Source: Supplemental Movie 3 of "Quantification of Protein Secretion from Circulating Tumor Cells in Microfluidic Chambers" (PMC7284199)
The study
The authors build a PDMS microfluidic chip with 1152 trapping chambers meant to separate circulating tumor cells (CTCs) from whole blood by size, then measure their membrane markers and the G-CSF they secrete. At each trap the channel height drops from 25 to about 7.5 µm, and two micropillars form a constriction.

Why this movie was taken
It belongs to the tests of the chip with human blood from healthy donors spiked with breast cancer cells. The text cites it with Movie 2 beside cultured SK-BR-3 and MDA-MB-231 LM2 cells and GFP-positive CTCs from LM2 mouse xenografts; which cells are shown here is not stated. In these tests cancer cells were visible by calcein AM staining or cytosolic GFP, so the bright signal is probably tumor cell fluorescence, over a grey view of channel walls and blood (our reading). Single panel; flow rate, frame interval and scale are not given for this movie.

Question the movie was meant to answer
How do fluorescent tumor cells in flowing blood behave at a trapping site, and what happens to the other blood cells?

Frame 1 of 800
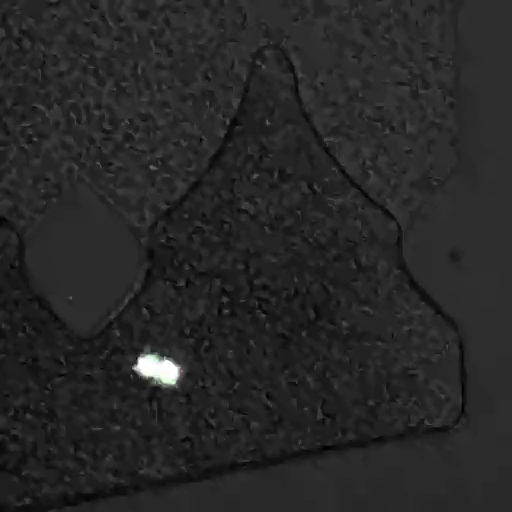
The system is a suspension of human blood with a few cancer cells passing a size-selective trap. Red cells are thin, highly deformable discs about 8 µm across and 2 µm thick, so they can tilt and fold through a 7.5 µm gap. Carcinoma cells of these lines are usually around 15 µm or more, with a large nucleus that resists squeezing, so they should stop where the ceiling drops. White cells lie between these extremes, and most can deform through. The test is whether size and stiffness together hold the tumor cells while blood drains past.

At this moment blood cells fill both compartments, seen as dense grain on either side of the dark outline, so they already occupy the trap's far side. The outline is probably the height step: the darker, tapering pocket would be the deep channel, where more red cells absorb light, and the paler region beyond it the shallow one. The solid diamond beside the pocket, free of cells, is probably a micropillar.

One brightly fluorescent, two-lobed body, probably two adhering tumor cells, lies in the deep region near the pillar's lower tip, well short of the pocket's narrow end. It is not yet trapped there; a single frame cannot show whether it is moving. The strong signal fits retained calcein or GFP, and so an intact membrane.

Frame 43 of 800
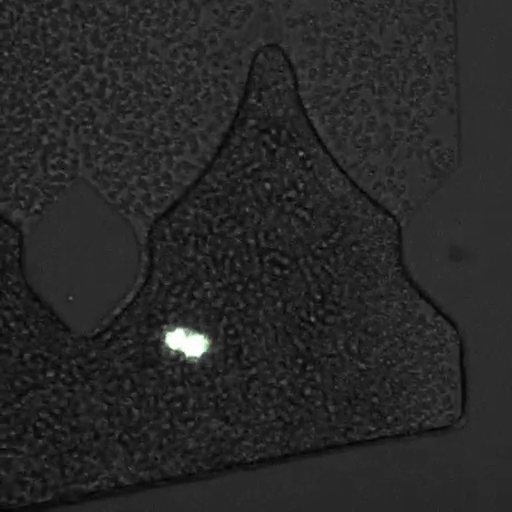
The tumor cells are now moving with the blood: the doublet drifts diagonally past the pillar's lower tip into the body of the pocket, toward its narrow end, covering a little less than its own length at a nearly constant pace. Such smooth travel fits passive transport by plasma flow rather than crawling, which needs a grip on the wall and usually changes cell shape. Its course also suggests that some of the flow leaves through the tapering pocket, so the blood probably steers the cells toward the trap.

The two lobes stay together and keep almost the same tilt, so they behave as one unit, held by adhesion or perhaps an unfinished division. Neither lobe flattens or stretches, as expected if the channel is still deeper than the cells.

Red cells still fill both sides of the step, with no visible pile-up at the narrow end. Their sharper grain is probably video compression clearing, and individual cells cannot be followed across the step here.

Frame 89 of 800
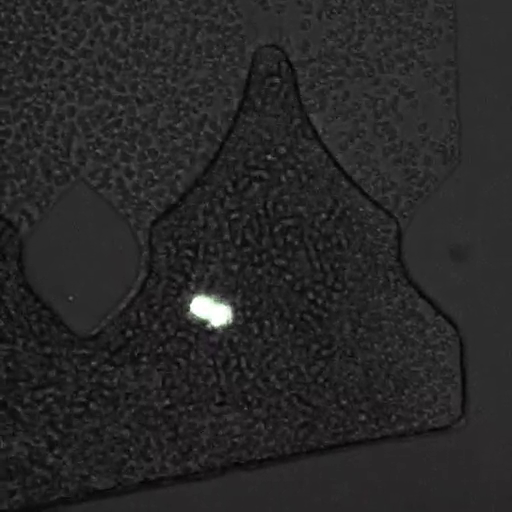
The blood still carries the tumor doublet deeper into the pocket, by a little less than its own length, and its course bends slightly more toward the narrow end, which strengthens the reading that flow leaving around there draws it in. The doublet turns by a little under 10°, mostly late in the interval, as the lobe nearer the pillar advances further; this fits uneven flow along its length. Both lobes stay attached without obvious stretching, so they do not yet seem confined and the step has not tested their stiffness.

At the narrow end, an unlabelled body with a bright curved edge rides into the tip, still advancing toward the step at the end of the interval, so nothing holds it yet. It may be a white cell, since these are rounder and stiffer than red cells, but a red-cell cluster is also possible. Just beyond the tip lies a smooth lane with few distinct red cells. It was there before this body arrived, and the cells in it move at about the speed of those on either side, so neither fast outflow nor an obstruction is needed to explain it. It is probably a cell-poor seam where the streams spilling over the pocket's two sides come together.

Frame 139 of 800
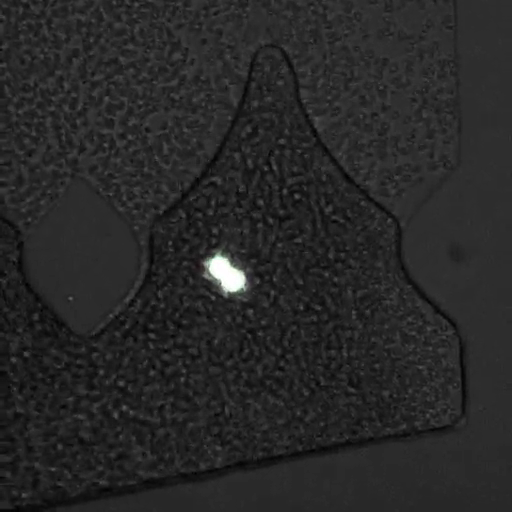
The blood carries the tumor doublet on toward the narrow end by slightly less than its own length, at a steady pace, and turns it by a further 20° or so. The lobe nearer the pillar still leads, bringing the pair's long axis closer to the pocket's axis. Drag from the pillar wall would hold that lobe back, so converging flow, which tends to line up elongated particles with the stream, probably drives the turn. Entering end-on would present the trap with roughly one cell's width instead of the pair's full length. The lobes remain joined, with no clear narrowing or stretching.

The unlabelled body inside the tip first shows a rounded outline about as wide as one tumor lobe and creeps closer to the step, slowing as it goes, then fades from view by about two fifths of the way through the interval. It left no lasting plug, but whether it crossed the step, broke up or moved out of focus cannot be seen. Red cells still fill both sides, and those ahead of the doublet form short strands running partly toward the tip, perhaps discs turned edge-on or stacked in the flow.

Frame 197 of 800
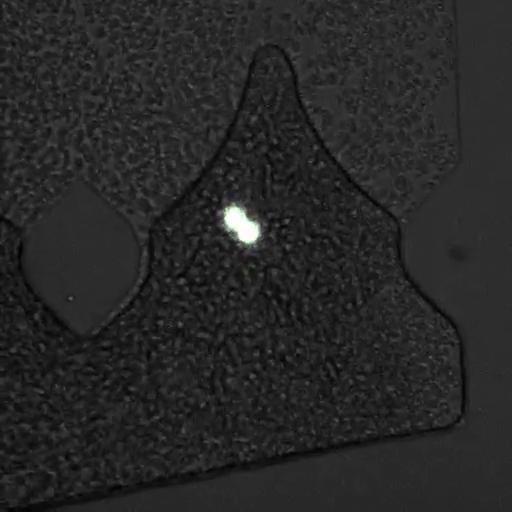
The blood carries the tumor doublet about one more body length, bringing it level with the upper half of the pillar, where the pocket walls begin to converge. It moves at a steady pace and drifts slightly toward the pocket's axis, so nothing holds it yet; its size and stiffness remain untested until it nears the narrow end, still several body lengths away.

The earlier alignment with the flow has not held: the pair swings perhaps 10° closer to the pocket's axis, then returns to nearly its starting tilt. Two joined cells in shear can rock this way, with local velocity differences and red-cell collisions probably contributing, so end-on entry is not assured. The waist between the lobes looks sharper, supporting two adhering cells, although a change in focus could do the same.

Red cells still fill the pocket ahead and the region beyond the step, without a visible plug, consistent with blood continuing to drain.

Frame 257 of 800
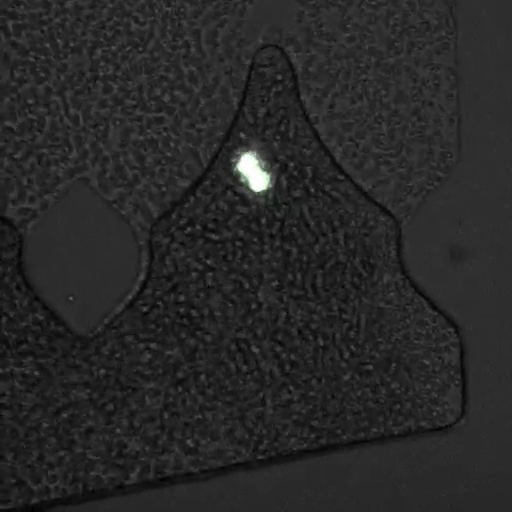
The converging blood now speeds the tumor doublet up. It advances a little more than its own length, slowly at first and then roughly one and a half times faster as the pocket narrows to a bit over half its width at the start. Red cells show the same pattern along the pocket's axis: those in the neck move about a third faster than those in its middle, so the cells ride a stream that quickens as it converges.

That stream does not leave mainly through the narrow end. Inside the tip itself the red cells move at only about a quarter of the neck speed, while just beyond both side edges they move obliquely outward and downstream, faster than in the neck. Most of the blood therefore seems to spill over the step along the sides before it reaches the tip, although these speeds come from groups of cells in focus and no single crossing is resolved. The smooth lane beyond the tip keeps its few cells, which move at ordinary speed.

The pair turns about 10° closer to the pocket's axis, with the same lobe leading. Accelerating flow pulls the front of a long body ahead of its rear, so alignment may now win over the earlier rocking. The waist fades briefly and returns, so the lobes show no lasting deformation. The doublet remains over two lengths from the tip, untrapped.

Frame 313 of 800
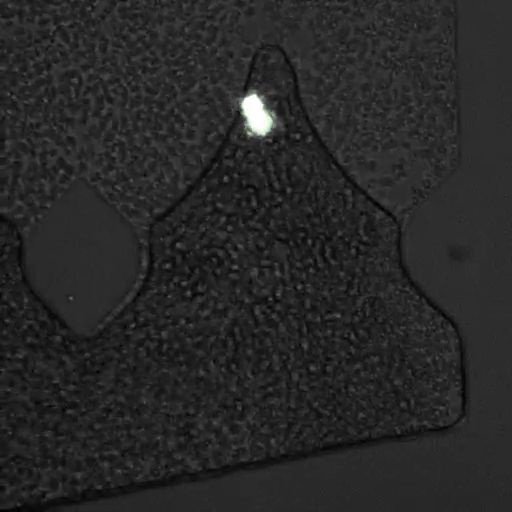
The tumor doublet has reached the neck of the pocket and is probably meeting the side step for the first time. The blood carries it about one and a quarter body lengths toward the tip, but over the last stretch it slows to roughly half its peak pace, although the channel is still narrowing. Two causes can act together. The leading lobe now overlaps the pillar-side edge, so friction or squeezing there may hold it back, though fluorescence spread makes true contact uncertain. The stream itself also dwindles here, because much of the blood has already spilled over the sides, and red cells in the tip were moving far more slowly than in the neck. The pair swings briefly toward the pocket's axis and then back, which could be a pivot on that edge.

Ahead of it, the tip shows less red-cell texture than before. The doublet now fills roughly half the neck, so it may restrict resupply of a region that was already slow; video compression could also smooth it. Blood still fills the space behind and keeps moving outward beyond both side edges. The lobes remain joined, their waist less distinct, about one body length short of the tip and still advancing.

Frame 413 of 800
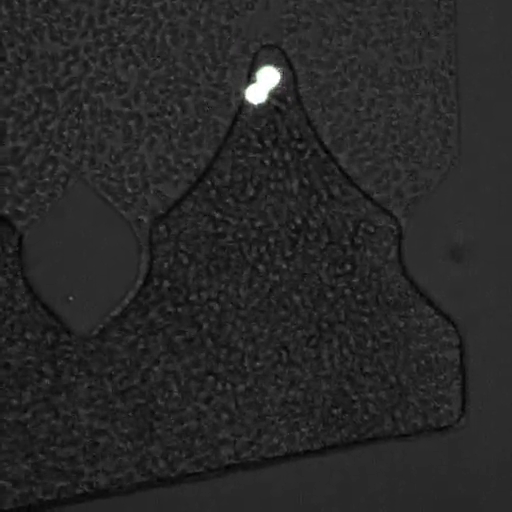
The pillar-side edge has caught the leading tumor cell, and the blood now swings its partner around it. The held lobe moves only about half a cell diameter, most of it early, and then stays put, while the trailing lobe sweeps across the neck and past it into the tip, turning the pair by roughly 120°. This supports the pivot suspected earlier: a cell partly wedged at the height step, or held by wall friction, becomes a hinge, and flow still pushes its free neighbour downstream. The turn is fast while the pair lies across the stream, then slows as it aligns with the pocket, as falling torque would predict.

The attachment survives this pull, and two rounded lobes with a sharp waist now strengthen the case for two adhering cells. Neither is visibly squeezed out over the step.

The tip ahead shows almost no red-cell texture, while red cells still fill the pocket behind and the region beyond. Those just outside both side edges keep moving outward, on the pillar side faster than before, so blood finds its way over the sides while the pair screens much of the already slow tip.

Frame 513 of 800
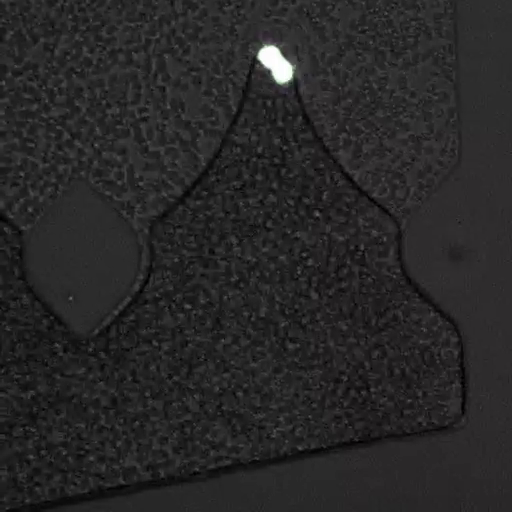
The blood frees the tumor doublet from the pillar-side edge and pushes it into the closed end of the pocket, so the earlier catch was only a temporary hinge. The pair keeps rotating in the same sense, by about 70° in all. It moves and turns quickly at first, until the front lobe nears the end. There it slows, and then the rear lobe swings to the opposite wall.

The pair now spans the tip obliquely and holds almost still, as expected if the height step blocks the front cell and the wall supports its partner. Pressure from the blood behind probably wedges them there. Both lobes remain broadly rounded and attached, with no thin extension over the step, which fits cells too large or too stiff to enter the shallow gap at this pressure.

Red cells remain dense in the pocket and beyond the step, but the strip just behind the pair looks paler and smoother. They may be draining sideways there faster than they are replaced, though video compression could also smooth the texture.

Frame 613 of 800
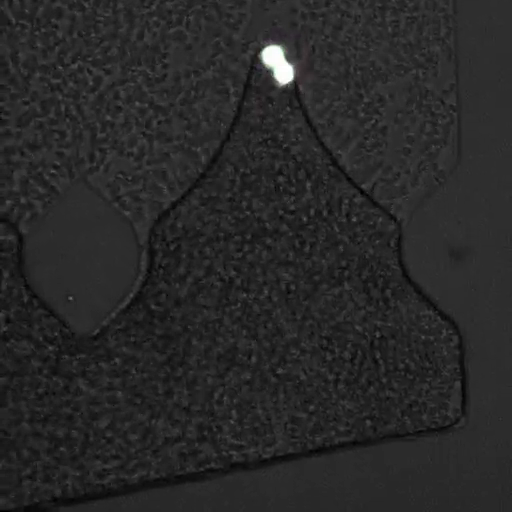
The trap now holds the tumor doublet: over this interval it moves by about a tenth of a cell diameter, after crossing the whole neck in a similar number of frames. The pair settles by turning roughly 5-10° closer to the pocket's axis, as the front lobe eases off the pillar-side wall while its partner stays against the opposite one. This fits cells nudged by blood pressure into a more stable seat. Neither lobe lengthens over the step, so the stiff nuclei and cell cortex probably still resist entry. The waist sharpens again, as if two rounded cells remain attached, and the strong signal argues against gross membrane rupture, although it is saturated and would hide a modest loss.

The blood has found a way round the occupied tip. Red cells in the pocket keep moving toward the narrow end, and those just beyond the side edges move obliquely away from it, most clearly on the pillar side, without packing behind the pair. Blood therefore drains over the sides, though individual crossings cannot be followed. The pale strip noted behind the pair has lost its straight edge, so it was more likely video compression than local drainage.

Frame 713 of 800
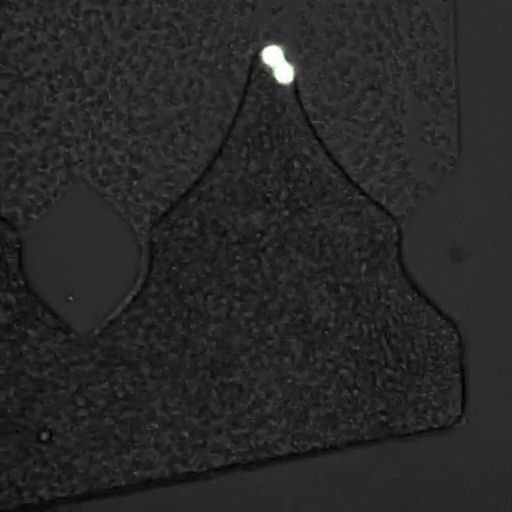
The trap keeps holding the tumor doublet while blood flows past it, now faster than when the movie began. The pair stays within a small fraction of a cell diameter of its seat, keeps its tilt and shows no progressive extension over the step, so any slow viscous yielding of the cells is too small to see here. Its two rounded lobes and bright signal persist, again consistent with largely intact membranes. Red cells in the outer deep channel move about one and a half times as far per frame as at the start, and those in the shallow channel above the pillar more than twice as far. A stronger drive or a changed resistance elsewhere in the chip could do this, and the doublet has resisted the stronger stream.

A new unlabelled, round body enters the deep channel below the pillar and drifts diagonally toward the pocket, covering roughly one doublet length in the last third of the interval. That is somewhat faster than the doublet's own early pace, in line with the quicker blood around it, so it is probably carried passively. The body is larger than the surrounding red-cell grain and a little over half as wide as a tumor lobe, so it is probably a white cell, though an unstained cancer cell or a small bubble is possible. It has not reached the step, so whether it can pass remains untested.

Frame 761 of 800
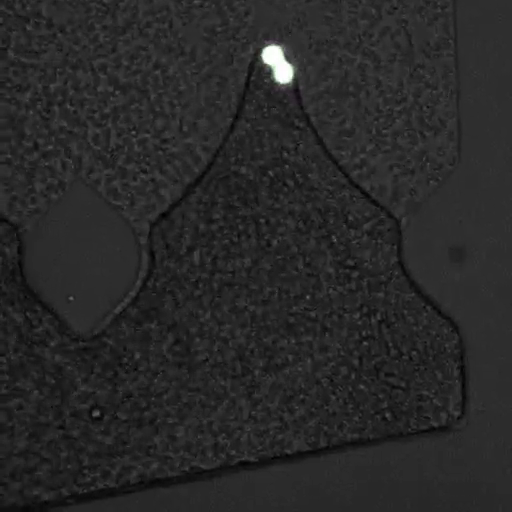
The blood still flows past the filled trap, and the unlabelled round body rides it from the outer deep channel to just past the pillar's lower tip. It covers about one and a quarter doublet lengths, somewhat faster than the tumor cells' own early pace. It halts midway for roughly eight frames and then recovers. Red cells around it keep their speed during the halt, so neither a flow pulse nor uneven frame timing explains it; a brief touch on the floor or ceiling, or crowding by neighbours, is more likely. Its path climbs away from the lower wall toward the pocket, as the doublet's did, so the trap still draws blood in, leaving over the open sides of the step. The body stays round and about the same size, which fits a white cell carried passively but does not exclude a bubble or an unstained cancer cell; it remains far from the step.

The doublet shows no visible change in seat, outline or brightness, so the tumor cells withstand this continuing flow without squeezing through or separating.

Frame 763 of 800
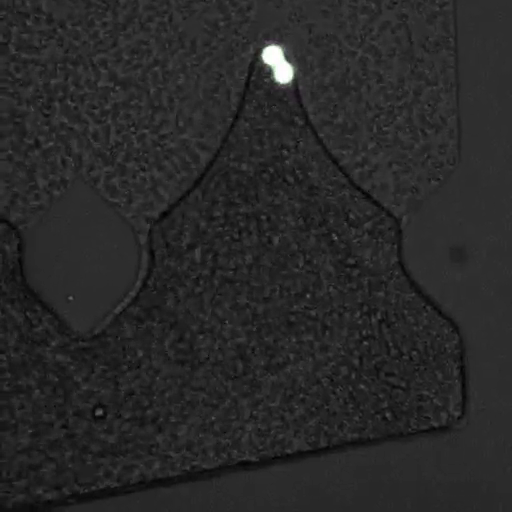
Red cells on the far side of the step are still flowing away from the trap while the tumor doublet stays put. Over these two frames, several small clusters in the shallow channel beyond the pillar keep a recognisable pattern and shift together, downstream of the step, by roughly a tenth of a doublet length. The pillar and step outline do not move, so this is blood moving rather than stage drift. The shift is small and video compression may distort it, but it is more direct support for outflow than the changing texture noted before. Crossing of the step by single cells is still not resolved.

The round body, probably a white cell, rides on past the pillar's lower tip by a similar distance, still round and far from the step. The doublet's seat, tilt and signal are unchanged, as expected if the step blocks these larger cells while plasma and red cells pass around them.

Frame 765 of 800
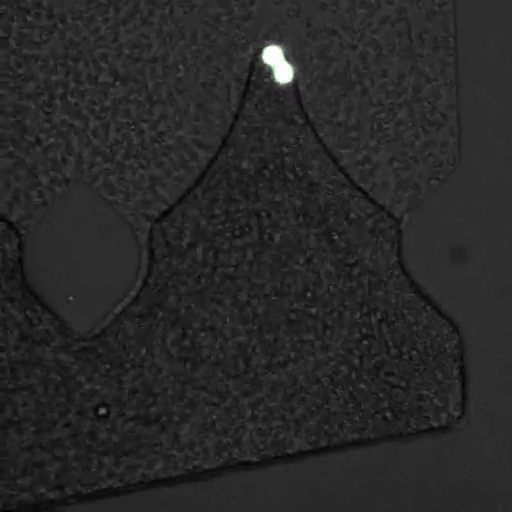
Red cells beyond the step keep flowing away from the trap, while the tumor doublet stays wedged. Over these two frames, cells in the shallow channel above the pillar move further downstream by roughly 8% of a doublet length on average, while the pillar and step stay still. The round body, probably a white cell, covers about 7%, the same as the red cells in the deep channel around it, so it rides at the speed of its surroundings. Red cells in the shallow channel are at most slightly faster. Blood should speed up where the ceiling drops, since the same volume must pass a shallower space, but the outflow also spreads along the long sides of the step, which would offset that. Neighbouring clusters move unequally, perhaps because red cells jostle one another or sit at different depths.

The round body stays round and still advances along the deep channel, so the filled trap has not stopped the supply. The doublet shows no change in seat, waist or signal, too brief a hold to reveal slow creep.

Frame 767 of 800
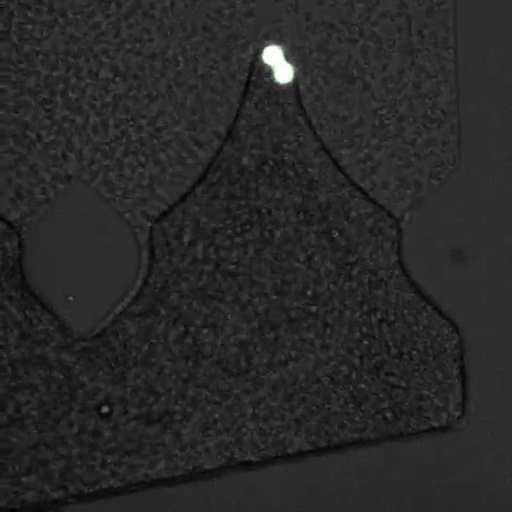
Red cells keep flowing on both sides of the step. In the shallow channel above the pillar, they move further downstream by roughly 9% of a doublet length, and those in the pocket shift by somewhat less, about 6% in its middle. The round body, probably a white cell, covers about 8%, in step with the red cells around it in the outer channel. Such small differences over so few frames are close to measurement error, but slower cells in the wide pocket are expected, because the stream broadens there before it converges on the neck.

Just beyond the pillar-side edge, the red-cell texture forms short streaks lying across the step. Red cells there move obliquely outward and downstream, faster than in the pocket, so the streaks are probably cells tilted or stretched as they spill sideways, though motion blur could draw them out too, and no single crossing is resolved.

The tumor doublet keeps its seat and shape, so outflow apparently continues around these retained cells.

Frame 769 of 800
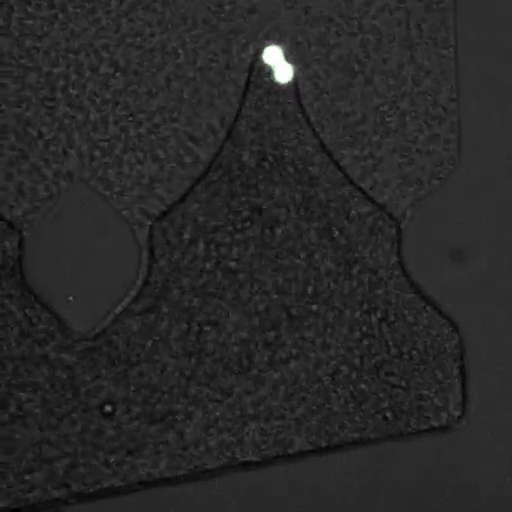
Red cells inside the pocket still stream toward its narrow end, so the retained tumor doublet has not stagnated the blood feeding the trap. Near the pocket's mouth, ring-like bodies, probably red cells lying face-on, advance by about 4-5% of a doublet length over these two frames, and cells in the pocket's middle by about 6%. Cells in the shallow channel also shift further downstream, and short streaks still fan away from the pillar-side edge, supporting sideways spill without resolving a crossing.

The round body, probably a white cell, covers about 7%, like the red cells near it in the outer channel. The pocket's red cells are therefore not outrunning it: blood slows where the channel opens into the wide mouth and regains speed only as the pocket narrows.

The doublet's seat, tilt and shape are unchanged, so this flow still does not push its cells over the step.

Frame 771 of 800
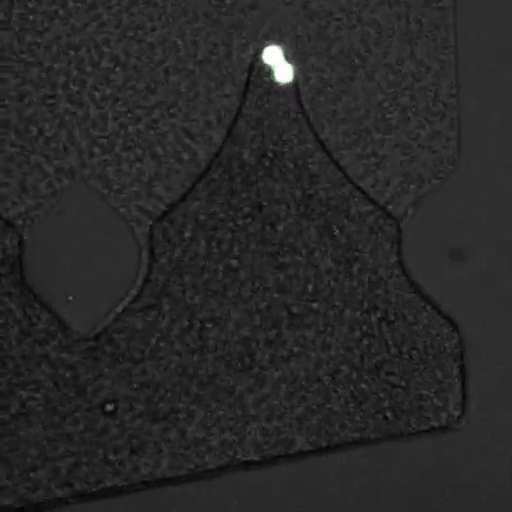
The round body, probably a white cell, begins to lag behind the blood around it. It advances only about 4% of a doublet length over these two frames, half its recent step, while red cells in the same deep channel keep moving by about 7% and those in the middle of the pocket by a similar amount. The supply to the filled trap has therefore not weakened; something local, such as contact with the floor or ceiling or crowding by neighbours, probably slows the body. It is still round and far from the step, so the step's height cannot be the cause.

Red cells in the pocket move unevenly, with a compact dark patch advancing less than other clusters. Different depths could explain this, because cells near the floor or ceiling travel more slowly than those at mid-height, but such shifts are close to measurement error. Short streaks just beyond the pillar-side edge remain in nearly the same place. Successive red cells may tilt alike as they spill over, but slow-moving cells would look similar, and no crossing is resolved.

The tumor doublet shows no change in seat or shape.

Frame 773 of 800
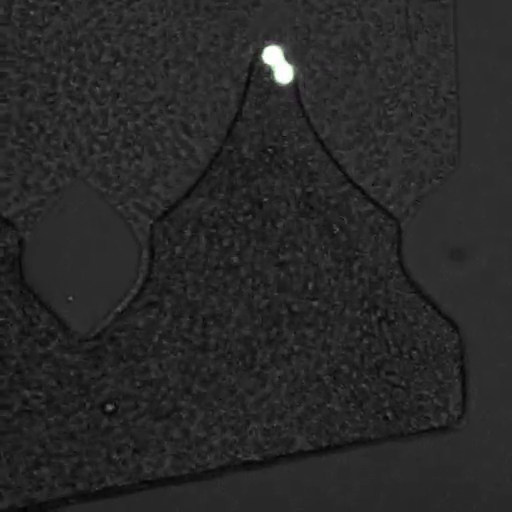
The round body, probably a white cell, has stopped: it shows no measurable advance over these two frames, while red cells around it in the deep channel keep moving by about 7% of a doublet length. A flow pulse would have slowed them too, so the hold is local, perhaps contact with the floor or ceiling, or crowding as in its earlier brief halt. It is still round and far from the step, so its passage remains untested.

Blood keeps feeding the occupied trap, with the pocket's red cells still moving toward the narrow end. Cells in the taper advance by about 8% of a doublet length, those in the pocket's middle by about 6% and those near the mouth by about 5%. This fits blood speeding up as the pocket narrows, although differences in depth add to the contrast.

The trailing tumor lobe looks slightly rounder at its rear. The change is as small as frame-to-frame flicker, so there is no good evidence of relaxation or slipping. The tumor doublet keeps its seat and tilt, without extending over the step.

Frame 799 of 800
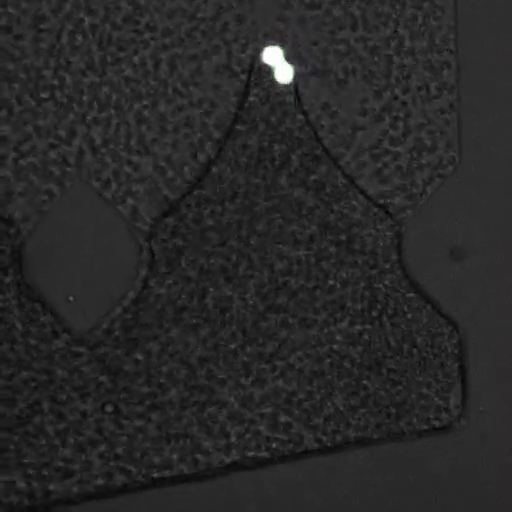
The unlabelled round body, probably a white cell, stays arrested in the deep channel beyond the pillar's lower tip while blood streams past it. It holds one position throughout, when its recent pace would have carried it at least half a doublet length. It is far from the step, so size exclusion cannot explain this. Red cells close by in the deep channel keep moving to the end, if anything slightly faster than before, and those in the shallow channel hold their speed. The flow has therefore not failed, and the body has most likely stuck to the floor or ceiling, as activated white cells can on surfaces coated with plasma proteins; a bubble could also lodge there.

Red cells in the middle of the pocket appear to move about a third more slowly than before, while those beyond the side edges keep streaming outward. In the shallow channel, red cells look like separate dark bodies and short clumps with clear plasma between them. This look arrives within a single frame step, together with a dimmer centre in the round body, and similar sharpening recurs earlier, so image encoding or focus probably explains it and it is not evidence of aggregation. A different layer in view could also account for the slower pocket cells.

The tumor doublet ends the movie wedged, two-lobed and bright, without passing the step. Passage of the round body was never tested.

